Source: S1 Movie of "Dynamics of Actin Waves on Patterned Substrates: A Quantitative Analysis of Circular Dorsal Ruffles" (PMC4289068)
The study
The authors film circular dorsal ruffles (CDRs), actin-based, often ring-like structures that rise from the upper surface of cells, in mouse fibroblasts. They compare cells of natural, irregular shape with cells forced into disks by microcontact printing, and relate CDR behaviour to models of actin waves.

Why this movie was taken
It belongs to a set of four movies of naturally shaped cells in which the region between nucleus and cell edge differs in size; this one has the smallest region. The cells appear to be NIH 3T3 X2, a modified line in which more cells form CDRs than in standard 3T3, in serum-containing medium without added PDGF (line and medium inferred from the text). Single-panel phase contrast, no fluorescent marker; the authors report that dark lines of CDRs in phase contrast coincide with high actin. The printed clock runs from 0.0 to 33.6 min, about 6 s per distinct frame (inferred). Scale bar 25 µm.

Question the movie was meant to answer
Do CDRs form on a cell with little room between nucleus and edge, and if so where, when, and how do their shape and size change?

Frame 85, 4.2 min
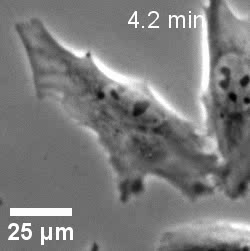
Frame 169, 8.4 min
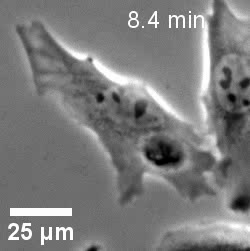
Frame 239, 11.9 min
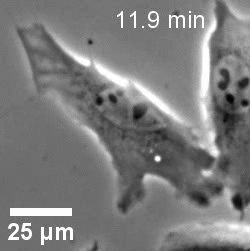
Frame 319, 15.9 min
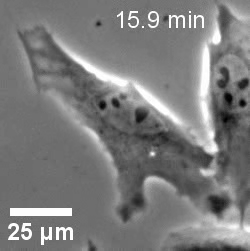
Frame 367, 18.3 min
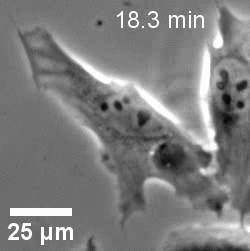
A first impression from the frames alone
Ring size stays nearly constant while the available space shrinks. Seen: the rings peak at similar sizes (first about 14 µm, second and fourth about 16 µm), while notes 8-9 put the shortest nucleus-to-margin gap at roughly 18 µm at 11.9 min and 14 µm at 25.9 min. The first ring stops several micrometres short of the lower margin, so it does not visibly stop by collision, whereas the fourth nearly fills its region. Known: actin fronts elsewhere often reverse at the nucleus or cell edge. Inference: in this cell an intrinsic limit (a timed signal, a finite actin or regulator pool, or membrane supply) may set size, and the fourth ring may fill its region only because the region has shrunk to the ring's natural size. This runs against the simple reading that space sets size.

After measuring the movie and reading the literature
Successive actin rings grew in one cell
In one small fibroblast, the last of four successive actin rings covered about 60% more area than the first (the middle two were alike) while the gap between the nucleus and a notch in the cell edge narrowed, so a fixed natural ring size is not shown and what stops the rings is untested.

No marker, no second tracer and no larger set of cells were available, so what stops these rings is untested. What follows is four rings in one cell.

A fibroblast with little room between nucleus and lower edge makes four dorsal rings in 34 min. The first reader proposed that they share one natural size while their space shrinks.

The shrinking is real at the notch in the lower margin: 19.4 to 14.3 µm. At the ring sites, which drift right, it is mixed. The inscribed circle is 22.4, 24.4, 20.6 and 18.9 µm and the shortest chord 20.0, 24.6, 20.8 and 19.2 µm, both falling after ring 2, while the length along the nucleus-to-ring direction does not fall.

Constant size is not confirmed. Peak areas are 113, 140, 148 and 181 µm² at the middle threshold, in the same order at all three, though rings 2 and 3 are not separable. The long axes are similar, which explains the reader's figures; the short axis grows by 40%.

This cuts both ways. It argues against one fixed size, but it also means that ring area does not follow local width in this cell, so the reader's weaker point, that space alone does not set size, keeps some support. Ring 4 does nearly fill its region (80% of the inscribed circle against 54% for ring 1).

The argument that ring 1 stops short of the edge is weak: rings of this kind usually reverse 5-10 µm before the edge, and ring 1 reaches 3.6 µm. The better point is that ring 1 leaves 11 and 16 µm unused at its sides. That is 1 of 4; for rings 2-4 the unused room lies at or beyond the narrowing above the notch, or within the usual reversal distance.

In other movies, traced rings reach about 524, 956 and 2,496 µm² in S2, S3 and S4, following free area, though the authors chose these cells to show that. S4 has contours of 2,496 and 1,165 µm² at different times. In S5, 6 of 8 rings lie within 289-357 µm², which favours a repeatable size there; one of the other two may be truly small.

The source paper already states that nucleus and edge limit size, that size scales with cell size, and that unobstructed rings reverse, with a limited resource proposed. It also plots recovery time against size. What is left is a four-ring series in one cell. A combined limit fits best, at about even odds.

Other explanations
1. One fixed intrinsic ring size (the reader's strong reading), about 10%. For: 6 of 8 S5 rings lie within 289-357 µm²; ring 1 leaves room at both sides. Against: 60% growth in S1; S4 contours of 2,496 µm² (12 min) and 1,165 µm² (36 min, perhaps not its maximum); S5 events 3 and 7 gave 251 and 228 µm². Event 3 looks full-sized by eye (segmentation failure), event 7 may be truly small.
2. An intrinsic limit that changes from ring to ring, for example recovery of a component, about 15%. For: intervals between onsets of 5.8, 9.3, 10.1 min precede rings of 140, 148, 181 µm² (3 of 3 in order). Against: three points, rings 2 and 3 not separable, confounded with time, position and cell shape.
3. Local surface differences as rings move right, about 15%. For: ring 1 is filled and haloed, ring 4 hollow with a thin wall; the paper says haloed fronts tend to decay at maximal extension. Untested here.
4. Pure collision with boundaries, about 10%. Against: ring 1's lateral room and no scaling with local width.

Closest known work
Nearest: PMC4289068 (opened), same cell; space-limited size, reversal without boundary contact, limited resource, recovery time against size. Left as new: only the series of four ring areas against local gap in this one cell.
PMC5481797 (opened, passages): CDRs usually reverse 5-10 µm before the edge; mass-conserving bistable model. No ring-size series in the passages read.
PMC7616836 (opened, passages): stalled-wave review extending PIP3-domain patterning to CDRs; no CDR size rule in those passages.
PMC7349605, PMC8233038 (search openings only, not opened): mass conservation in actin waves; size scaling of yeast actin cables.

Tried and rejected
The a check 'notch gap' output fell on the left margin and was replaced by a check. Early segmentation peaks for ring 3 (frame 395) and ring 4's leak onto the margin halo were removed with tighter boxes and opening. S5 event 3 (251 µm²) is a failed segmentation by eye; event 7 (228 µm²) may be a real small ring and is kept as evidence against constancy. Scale for S3/S4 is approximate because the bar rows in a check were ragged. My first version said every ring leaves clear lateral room and that local space does not shrink; both were too strong and are narrowed here.

